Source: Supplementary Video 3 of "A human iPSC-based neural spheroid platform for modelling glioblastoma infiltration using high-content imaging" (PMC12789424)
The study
The authors co-culture patient-derived glioblastoma cell lines (GBM1, GBM20) or a non-tumour human neural stem cell line (NS17) with spheroids of cortical-like neurons made from human iPSCs by NGN2 induction. The spheroids sit on laminin-coated plates and extend radial axons. Cell behaviour is compared with and without axons.

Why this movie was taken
It is the GBM20-with-axons condition of the live assay; GBM20 comes from a recurrent, previously treated tumour. No drug is added. Cells are unlabelled and imaged by quantitative phase on a Livecyte, in greyscale. The neural spheroid is at the right of the field and its axons extend to the left. Coloured outlines are the software's cell masks for tracking, not fluorescent markers; segmentation is automatic, so an outline alone does not prove that an object is a GBM20 cell. Single panel, one image every 15 min for 24 h; the printed clock (hours:minutes) runs from 00:00 to 23:59. No scale bar is visible.

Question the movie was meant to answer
How do GBM20 cells move in a field containing axons and a neural spheroid, and does their movement have any preferred direction?

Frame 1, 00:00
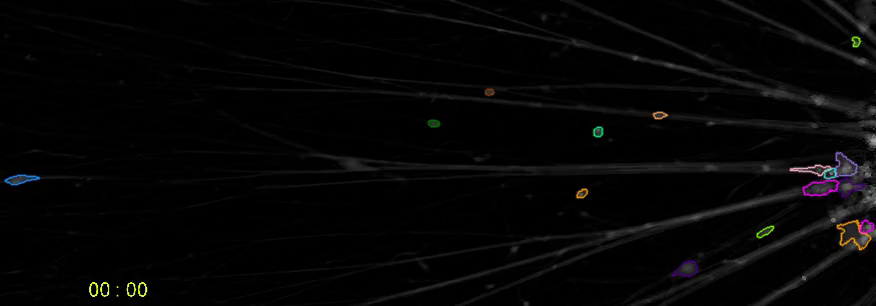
The neural spheroid is a ball of human NGN2-induced cortical-like neurons whose axons have grown out over laminin and bundled together, giving tumour cells two surfaces to crawl on: the coated plate and the axons themselves. The bundles are thick where they leave the spheroid and thin out and separate distally, so the outgrowth is already well established.

Glioma cells generally migrate by extending a leading process, gripping laminin through integrins and pulling the cell body forward with actomyosin; they can also migrate along axon tracts and on cultured neurons (PMC10937189). Because these axons are radial, they could guide GBM20 cells along one axis, while cues from the spheroid might also bias them inward or outward. The movie tests whether either happens.

At the start, candidate GBM20 cells are sparse and unevenly spread. Several outlined bodies crowd the spheroid margin, some broad and angular as if adherent, one drawn into a long process that lies along a bundle and points away from the spheroid. A lone elongated cell sits far out, parallel to the distal axons; an unoutlined slender body lies at a junction of the central bundle, and a broad one sits between the lower bundles. Smaller, compact objects may be poorly spread cells or debris; some marginal outlines could be neuronal. Quantitative phase reports dry mass, not identity, and alignment alone does not yet show travel.

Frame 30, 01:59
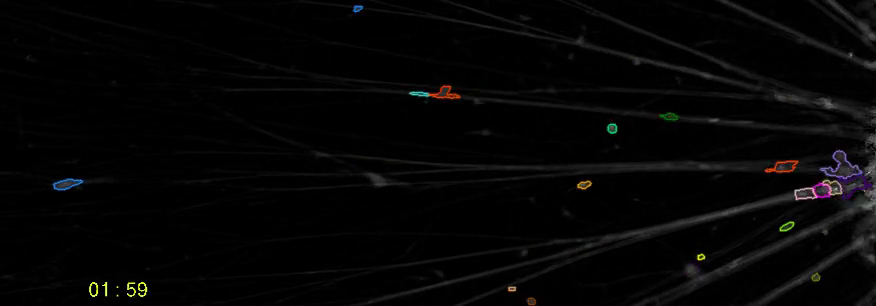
The distal cell now shows real directed travel: it crawls inward along the outermost axons, covering slightly more than its own length toward the spheroid. It barely moves for the first half hour, then advances steadily without reversing, staying elongated along its path. Persistent polarity, with protrusion at the front and contraction behind, would explain this; whether a spheroid cue or simply axon alignment sets the direction cannot be told from one cell.

The axon-junction body travels too. It slides inward by about two-thirds of its length and steps off the central bundle along an oblique strand, changing from slender to angular, so it is probably an adherent cell moving between axons. A compact object starting between axons reaches a bundle sideways, suggesting that cells can move onto axons from the plate.

Cells at the spheroid margin reshape but mostly stay put. Their outlines split and merge, so the process I described along the bundle is not dependable evidence of outward migration; it may include axon.

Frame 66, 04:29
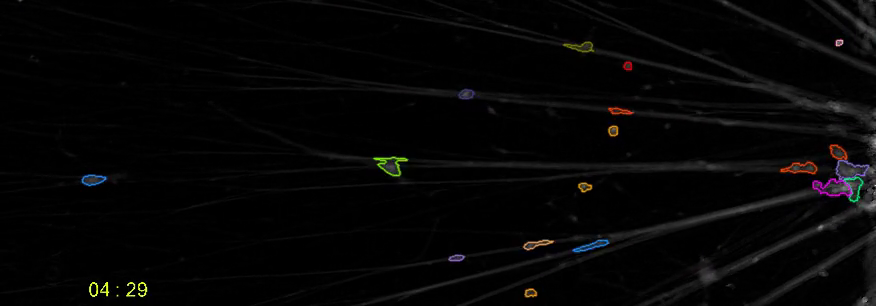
The distal cell keeps its inward polarity but now moves in bursts: it edges forward, stalls for about an hour, then surges after about 03:30 and slows again, ending shorter and rounder. It gains about three-quarters of a body length in two and a half hours, so the steady advance I described earlier was only one phase. Glioma cells elsewhere often alternate leading-process extension with abrupt pulling of the cell body; the final shortening fits rear retraction, probably myosin-driven.

The axon-junction body also shifts inward and back up against the central bundle, finishing with a crossbar along it, as if transferring adhesion from the oblique strand to axon. The broad lower body settles onto its nearest bundle and moves inward by about half its length, mostly after 02:29. Nearer the spheroid, a bright spot in the central bundle creeps inward as well, but it keeps its place within the bundle and is probably an axonal swelling rather than a cell.

Two compact bodies between bundles only jiggle, so a general drift is unlikely. At the margin, one outline becomes two touching bodies, which does not establish division. Inward bias is emerging, but from few cells.

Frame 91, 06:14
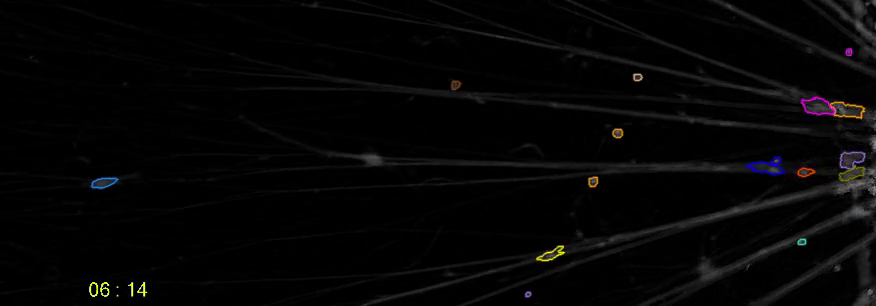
Movement along the axons now runs both ways, weakening the inward bias I suggested earlier. The axon-junction body reverses: although its mask is lost, it remains visible, creeping outward along the central bundle and ending compact and bright near the branch point. Its adhesion has probably shifted onto the axons, which set an axis but leave polarity free to switch. Its identity as a GBM20 cell is still unproven.

The distal cell stalls for the first hour, then advances inward by less than half its length after about 05:29, repeating its stop-and-go behaviour.

On an upper bundle, two adjoining bodies separate, one edging outward and the other inward until it is lost. Separating neighbours or recent division could explain this, but no mitotic rounding or cleavage is resolved.

Near the spheroid, a compact object appears to shift outward and meet the central bundle, while the larger body behind it barely moves. The two large outlines newly drawn on the upper bundle probably include axon already there, so they do not show cells arriving.

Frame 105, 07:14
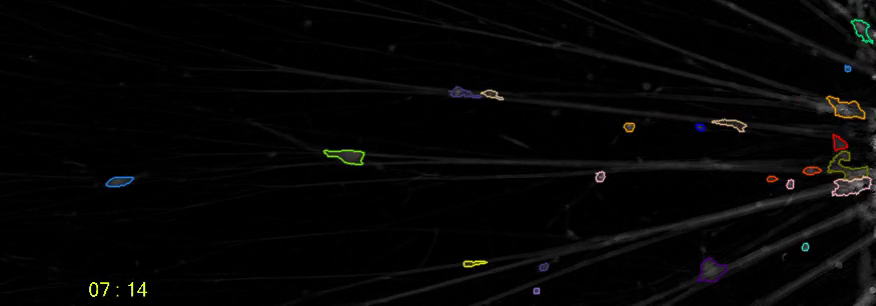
The cells on axons keep moving in both directions, strengthening the view that the tracts fix an axis more firmly than a direction. The axon-junction body continues outward: it creeps at first, then by 07:14 has stretched from a compact blob into a tapered shape with its thin end pointing distally. That fits a leading process extending along the axon and the soma following. Meanwhile the distal cell, stalled earlier, advances inward at an even pace by just over half its length.

On the upper bundle, a compact body beside the axons settles onto them, then elongates inward toward its neighbour. Spreading on axonal adhesive sites probably drives this, and their renewed contact makes recent division a less necessary explanation for the gap noted earlier.

Near the spheroid, a small compact body crosses the central bundle sideways rather than following it, so contact does not guarantee capture.

The lower-bundle cell's apparent outward leap is probably a label switch, since separate objects already occupied both positions. The star-shaped body newly outlined lower down was already present.

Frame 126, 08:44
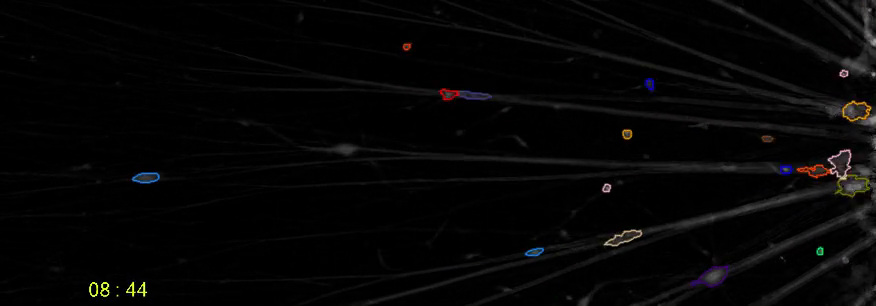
Polarity and travel now come apart: several cells reshape on the axons while only the distal one keeps migrating. It gains about one body length inward, and roughly half of that comes after 08:14, without turning, so its polarity has held for over eight hours despite pauses.

The axon-junction body continues outward at first, by about a quarter of its length, as its earlier taper suggested, but it stops at the branch point by 07:59 and then slips slightly back. Although its outline is lost, it stays visible as a spindle with processes along the axons; opposing adhesions may be balancing its pull.

The star-shaped lower body, the broad one that settled on this bundle earlier, draws into a spindle along it with almost no displacement, suggesting that axonal contact guidance can align a cell before, or without, migration. From outside the field, below the lower bundles, a new cell sends in branched processes by 08:14, and its bright soma follows by 08:44, apparently crawling on the plate.

Near the spheroid, a compact body probably moves sideways onto the central bundle, while its elongated neighbour edges inward to meet a margin body. The large inward jump on the lower bundle is unsafe as a track, because another object remains near the starting point.

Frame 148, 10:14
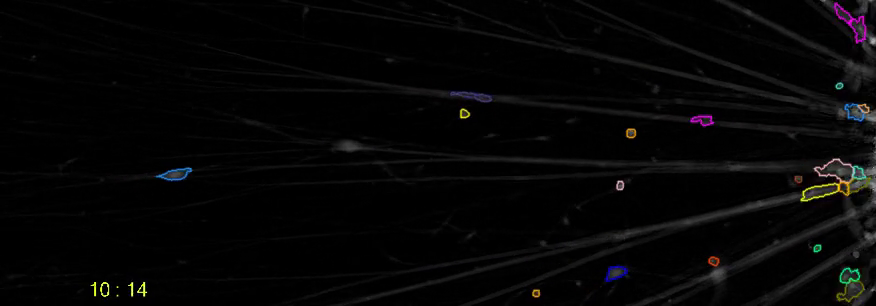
Attachment to axons looks reversible: the compact body that had settled on the upper bundle bends away at 08:59, and by 09:29 a rounded body lies just beside the axons, probably the same one despite the lost mask. Its grip on the axons may have been weaker than its grip on laminin.

The distal cell crawls inward by about one body length, mostly before 09:44. It then stalls but lengthens at both ends, as if protrusion continues without pulling the soma forward.

The angular body that entered from below advances by nearly one and a half body lengths, inward but more steeply than the nearby axons run, so the plate may also support migration. A compact mid-field body shifts slightly inward, while its close neighbour barely moves. A swelling inside the central bundle, probably axonal, also slides steadily inward, at roughly a tenth of a cell length per hour, while landmarks among the distal axons show no such shared motion. The proximal axons are probably being drawn toward the spheroid, much as bundled cortical axons contract elsewhere (PMC10999686), so slow inward creep near it need not be crawling.

The axon-junction body holds its place, as does the star-shaped one, now unmasked and less clearly spindle-shaped. Near the spheroid, the elongated cell draws back inward and becomes inseparable from its margin neighbour. Several new bundle outlines probably enclose axon.

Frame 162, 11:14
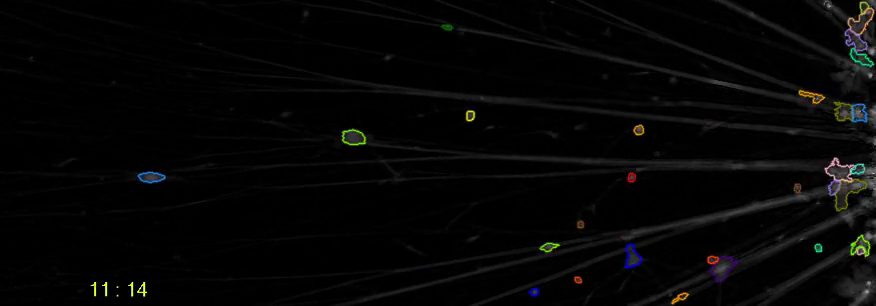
The distal cell has switched polarity. After more than ten hours of net inward progress, it now crawls outward along the same axons by a little under one body length. It holds still until 10:29, then shortens as its inward process retracts. The largest step falls between 10:44 and 10:59, and a smaller one follows. The two-ended stretch noted earlier was therefore probably a tug-of-war between opposing protrusions that the outward end won, perhaps by taking over Rac-driven protrusion while myosin pulled in the other end. The reversal further weakens the case for a steady spheroid attractant.

The angular lower body keeps moving inward and obliquely, ending triangular with its tip toward the nearest bundle, probably transferring its grip from plate to axons. The axon-junction body broadens and begins to slide sideways off the axis of the central bundle, by about a third of its length, consistent with processes retracting and adhesion loosening; no division is visible. A compact mid-field body drifts inward toward the central bundle.

The star-shaped body edges inward along its bundle by about a fifth of its length, slowly enough for the sliding axons to be carrying it. Margin cells reshape in ways the unstable outlines cannot resolve.

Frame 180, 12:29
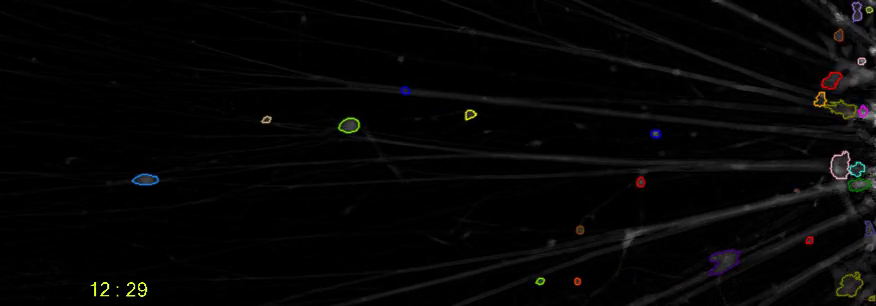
Two cells now cross between axons and plate, so axons act as preferred but escapable tracks. The angular lower body reaches the nearest bundle, bearing out the transfer I suggested. It creeps until 11:59, then steps onto the axons by 12:14 and ends star-shaped astride them, with a thin tail trailing onto the plate it came from. The slow approach and quick step fit a leading process gripping the axons before myosin pulls the soma across, though part of the tail may be a crossing neurite.

The axon-junction body does the reverse. It rounds up and keeps sliding sideways from the branch point by about half its length, mostly after 11:44, extending the slide that began in the previous hour. A strand still seems to join it to the branch, perhaps a trailing process or a tugged axon.

The distal cell adds about a third of its length outward by 11:44, then stalls, so its reversal has not become sustained outward travel. The star-shaped body creeps inward again by about a quarter of its length. The large margin cell below the upper bundles loses its corners, probably by retracting protrusions.

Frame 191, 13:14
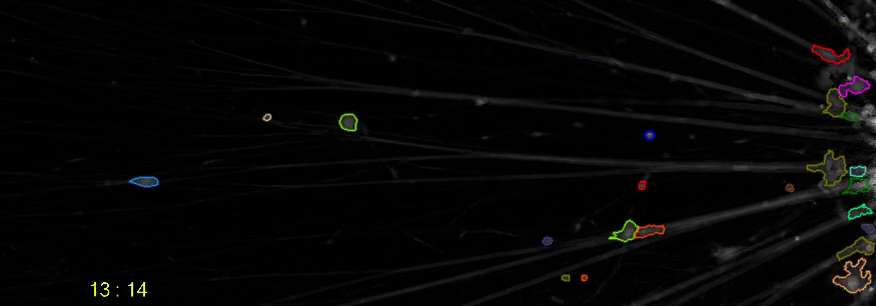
Contact with axons again captures a body from the plate: the compact mid-field body below the upper bundle creeps inward and sideways, lengthens parallel to the axons by 12:59, and by 13:14 sits on them as a bright spot without its mask. It probably gains grip on axonal adhesion sites, though its identity as GBM20 is unproven.

Among the larger candidates, the star-shaped body moves most: it slides inward and sideways by about a third of its length, off its bundle and onto thinner strands beside it. The distal cell stalls, its outer end tapering slightly, so polarity may persist without traction. The axon-junction body rounds up further but barely moves, consistent with weakened adhesion; early mitotic rounding is possible, but no division is seen. The angular lower body stays astride its bundle with its tail still on the plate; its outline drops out and returns at 13:14, now beside a second outline that covers a bundle swelling already present.

The margin cell at the central bundle spreads and becomes angular, its edge advancing slightly outward. The long process now outlined ahead of it probably includes pre-existing axon. The upper margin outline's sudden shift is probably a label switch, since a rounded body remains near the old position.

Below the lower bundle, one compact object moves steadily inward toward its slower neighbour, apparently on the plate.

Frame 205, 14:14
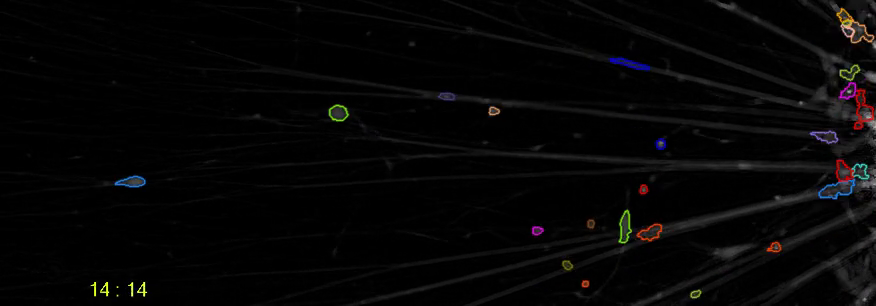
Leaving and switching axons now dominate, so the tracks hold cells only loosely. The compact body captured on the upper bundle edges inward, then slips off sideways by 14:14; the secure grip I suggested was short-lived.

At the margin, what I called one spreading cell on the central bundle was probably overlapping cells. It becomes a crosswise shape by 13:29 and separate lobes by 13:44; the outer lobe then pulls away toward the bundle above, tapering outward. A bridge between bundles followed by rear release would explain this, though the masks are unstable and division cannot be excluded.

The distal cell resumes outward travel by about half its length, mostly after 13:29, its outer tip drawn out like a leading process, so its reversed polarity outlasted the stall. The axon-junction body stays round, yet slides outward and farther from its branch, fastest at the end, without dividing.

On the lower bundle, the angular body that came up from the plate retracts its axon-aligned process and turns crosswise by 13:44, its tail trailing on one side and its front reaching past the bundle on the other. It is therefore crossing the axons rather than turning along them. The outline beside it covers a bundle swelling, not a neighbouring cell. The star-shaped body stops, but from about 13:44 it extends a process outward toward that same bundle.

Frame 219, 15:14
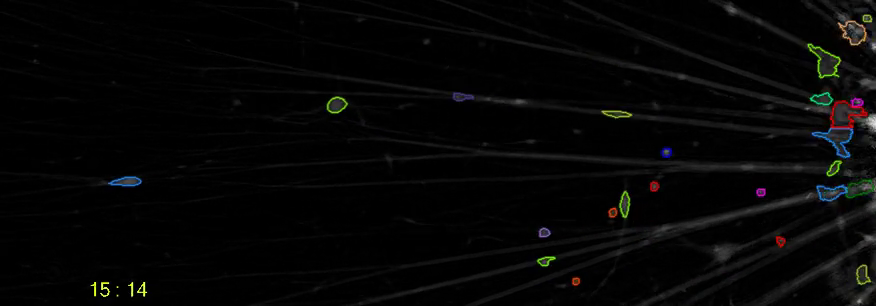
Travel off and across the bundles now dominates, so the radial axons are only one of the cells' routes. The angular body that turned crosswise completes its crossing of the lower bundle: it still has a foot along the bundle at 14:29, loses it by 14:44 in its fastest step, and ends as a spindle about two-thirds of its length beyond. It has gone from plate, over axons, to the far side in about three and a half hours. A faint strand runs ahead of it and its thin tail stretches behind, so it may be following a crossing neurite rather than bare laminin. The bundle swelling it leaves behind is axonal material, not a second cell.

The axon-junction body, still round, creeps sideways toward the bundle above by nearly half its diameter. Sustained movement without flattening suggests weak, amoeboid-like adhesion and makes mitotic rounding less likely. On that bundle, a slender body moves inward, while the compact one that slipped off probably rejoins.

The distal cell thins and gains little outward. The star-shaped body keeps its outward process toward the lower bundle. Below, compact objects move in opposite directions, so no shared drift carries them. The large new margin outlines mostly cover material already present.

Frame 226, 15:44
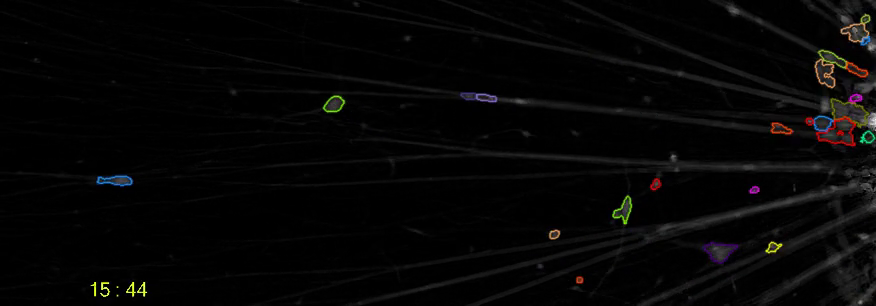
The outer cells keep moving along, across and onto axons without a common direction, so polarity looks set cell by cell. The distal cell pauses until 15:29, then crawls outward by about a quarter of its length. Its front and rear both shift and its outer process thickens, so this is a true step, probably a leading process gripping the axons before the rear releases.

The cell that left the lower bundle creeps back toward it, still lying along the faint crossing strand. That supports a neurite track over bare laminin; its new side lobe is probably the compact neighbour making contact. A compact mid-field body moves from the plate to the edge of the central bundle. On the upper bundle, the slender body edges inward until it touches another, newly outlined one.

The axon-junction body stays round and stalls, so its sideways creep has not continued. At the margin, shifting outlines redivide crowded cells and axons, establishing neither division nor departure.

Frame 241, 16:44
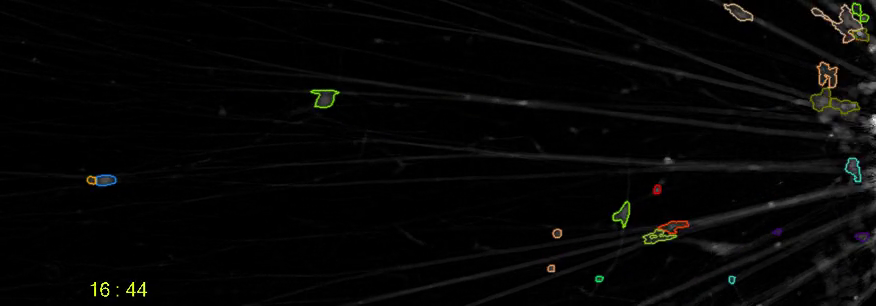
The axon-junction body regains a spread, polarised form by gripping the next bundle. Still round at 15:44, it puts out a corner toward that bundle by 15:59, lengthens it inward along the axons by 16:29, then extends the other way too, ending T-shaped with its flat edge on the bundle. Its soma shifts about half a diameter toward the bundle and outward. Adhesion and actin-driven spreading on axons probably replace its weak sideways creep, which further weakens mitotic rounding.

The star-shaped lower body builds a thick outward process that thins to a strand and reaches the lower bundle, while its soma hardly moves, so it probably now has a foothold on the next track before committing its body. The distal cell gains about a third of its length outward, mostly by 16:14, then stalls. Its rear advances more than its front, so the cell shortens, as expected of myosin-driven retraction. The cell on the crossing strand slips back slightly but stays there, and separate outlining supports its side lobe being a neighbour.

At the margin, one body stretches between bundles toward the cells below and then forks, probably testing several footholds. A smaller one spreads beside the spheroid. The large central outline disappears, but its material remains visible, so no departure is shown.

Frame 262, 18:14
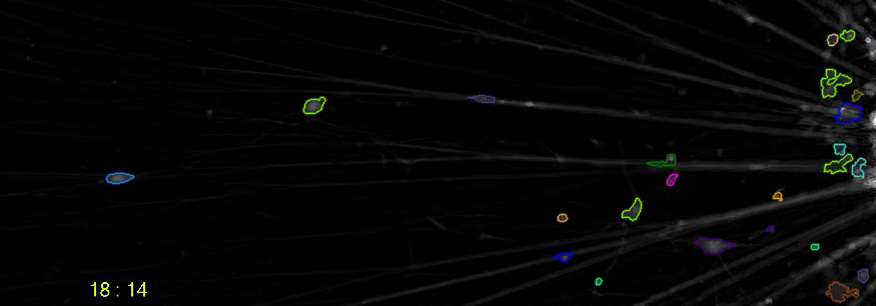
The distal cell switches polarity a second time and crawls inward again, so its earlier outward run was not a commitment to leave. It holds until 17:14; its inner end then extends until about 17:44, and the outer end follows, for a net gain of roughly half a body length. Protrusion followed by myosin-driven rear retraction would fit. The same axons serve both directions, again favouring an internal polarity switch over a steady spheroid cue.

The axon-junction body loses most of its foothold: its axon-aligned edge shrinks, briefly reappears at 17:44, then goes, and the soma slips outward and away by about half its diameter. The lasting grip I inferred last time was therefore only temporary.

The cell on the crossing strand withdraws its foot and bends into a crescent, edging inward after 17:29. One compact object reaches the lower bundle and lengthens along it by 18:14, while another steps late toward the central bundle.

The broad outline drawn below the lower bundle at 18:14 is the star-shaped body. Its outward process keeps reaching toward that bundle, and its soma only begins to follow at the end. Beside the spheroid, a process apparently extended along the central bundle is shorter again by 18:14, so no departure is shown.

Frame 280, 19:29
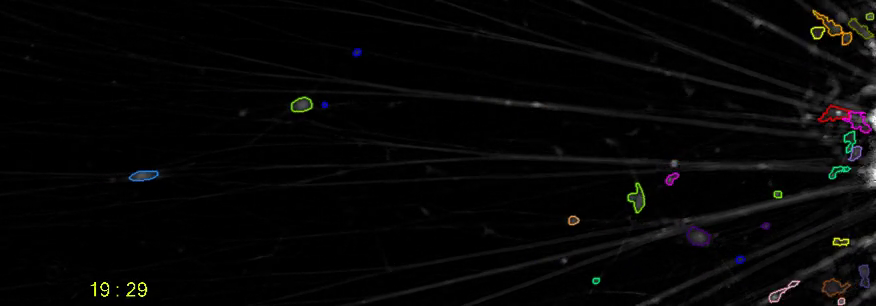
The distal cell keeps its renewed inward polarity and gains most of a body length along the same axons, creeping evenly until 19:14 and taking its largest step last, so this second reversal has become sustained travel. Other candidates go elsewhere. The axon-junction body drops its last lobe by 18:29 and, compact again, glides outward by about half its length before slowing, consistent with weak adhesion. The star-shaped lower body now follows the process it had sent outward, moving about half a body length toward the lower bundle and shortening as its inward process retracts, probably by myosin contraction. Because bundle swellings nearby slide the other way, toward the spheroid, this is active travel.

The crescent cell straightens along the crossing strand by 18:59, with a new side lobe, and edges toward the central bundle, so that strand still seems to guide it.

At the margin, the forked body stretches down to the next bundle by 18:59; afterwards only a thin curved process clearly bridges the gap. The soma has probably moved onto that bundle, though crowding hides it. The lower-bundle compact body stays put; its apparent inward leap is a label switch.

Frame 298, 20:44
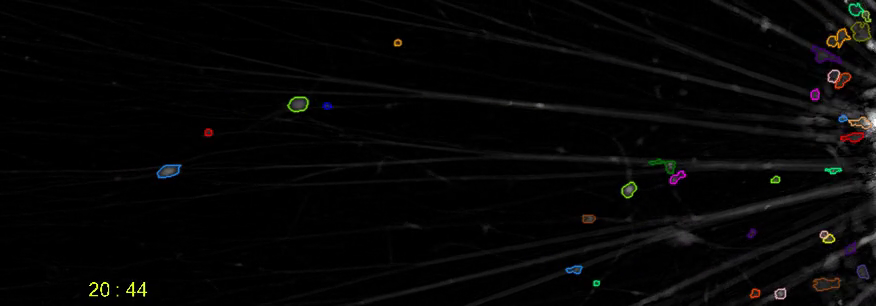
The distal cell completes a second sustained run inward, gaining nearly one body length along the same axons. It slows throughout and ends shorter and more angular, so retraction at its rear is probably outpacing new protrusion at its front. Meanwhile, a compact object nearby moves steadily outward, apparently along a faint crossing strand. The opposed paths argue against drift out there, though its identity as GBM20 is unproven.

The crescent cell closes on the central bundle without securing it. It narrows, sends a thin process toward the bundle by 20:14, then loses it after 20:29 and rounds up, its soma having moved by about half its length toward the bundle and slightly outward. Traction followed by a protrusion that failed to form lasting adhesions would fit.

The star-shaped lower body loses its mask but stays plainly visible: it moves outward by a further third of its length and presses against the lower bundle by 19:59, with strands trailing on its inward side. The outward process has thus drawn its soma from one bundle system to the next. The axon-junction body stalls, still round.

At the margin, compact outlines replace the curved bridge, so my suggestion that its soma had transferred to the next bundle remains unconfirmed.

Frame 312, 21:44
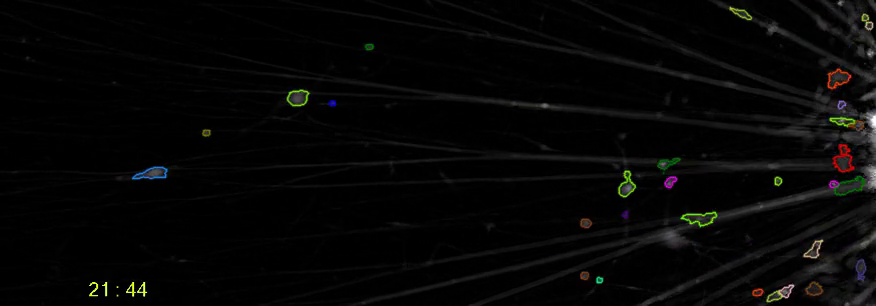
The distal cell switches polarity a third time and again travels outward along the same axons, so its last inward run was no more committed than the first. It barely moves at first, then accelerates after 21:14, its soma gaining about half a body length. Its outer end leads and its rear lags, so it lengthens and tapers, as expected if protrusion at the new front outpaces myosin-driven rear retraction.

The star-shaped body, still unmasked, also travels outward, sliding along the lower bundle by about a third of its length while the axonal swelling beside it moves inward, so it crawls against the motion of its own track.

The crescent cell keeps probing the central bundle: a thin process appears by 20:59, shortens, then regrows by 21:29 with a swollen tip just short of the bundle. Its soma hardly moves, so any adhesion at the tip is probably still too weak to pull the cell body across. The axon-junction body, still round, creeps sideways toward the bundle above by about a third of its diameter.

A compact object among the upper axons glides outward for several diameters while a smaller one edges inward, arguing against drift among the distal axons; either could be debris. Near the spheroid, one of a compact pair probably spreads into a spindle. Other margin outlines merge or flicker, establishing neither fusion nor departure.

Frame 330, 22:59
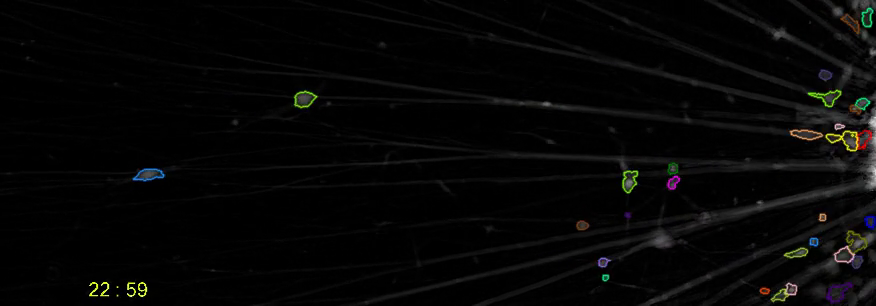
The crescent cell now seems to convert probing into traction: its thin process shortens and thickens into a blunt, forked lobe by 22:29, while the soma moves toward the central bundle by about a third of its width. The process probably gained enough adhesion for myosin to pull, so my view that its grip was too weak needs softening, although no crossing is seen.

The star-shaped body keeps travelling outward along the lower bundle, by nearly half its length, its soma bright and compact with strands still reaching the central bundle and the axons behind it. This is now the most sustained outward run in the field.

The distal cell barely moves, so its third reversal has not become sustained outward travel. The axon-junction body, round for hours, grows a point inward along the axons by 21:59 and gains about a third of its diameter that way, mostly by 22:29; the point shortens by 22:44 and returns by 22:59, suggesting partly recovered polarity.

Near the spheroid, a compact object drifts outward after 22:14 and probably reaches the lower bundle. Below it, one outlined body becomes two that touch, then separate outward and inward; overlap or division could explain this, but no mitotic rounding is resolved. Patchy phase reconstruction at the margin makes vanished outlines there unreliable as departures.

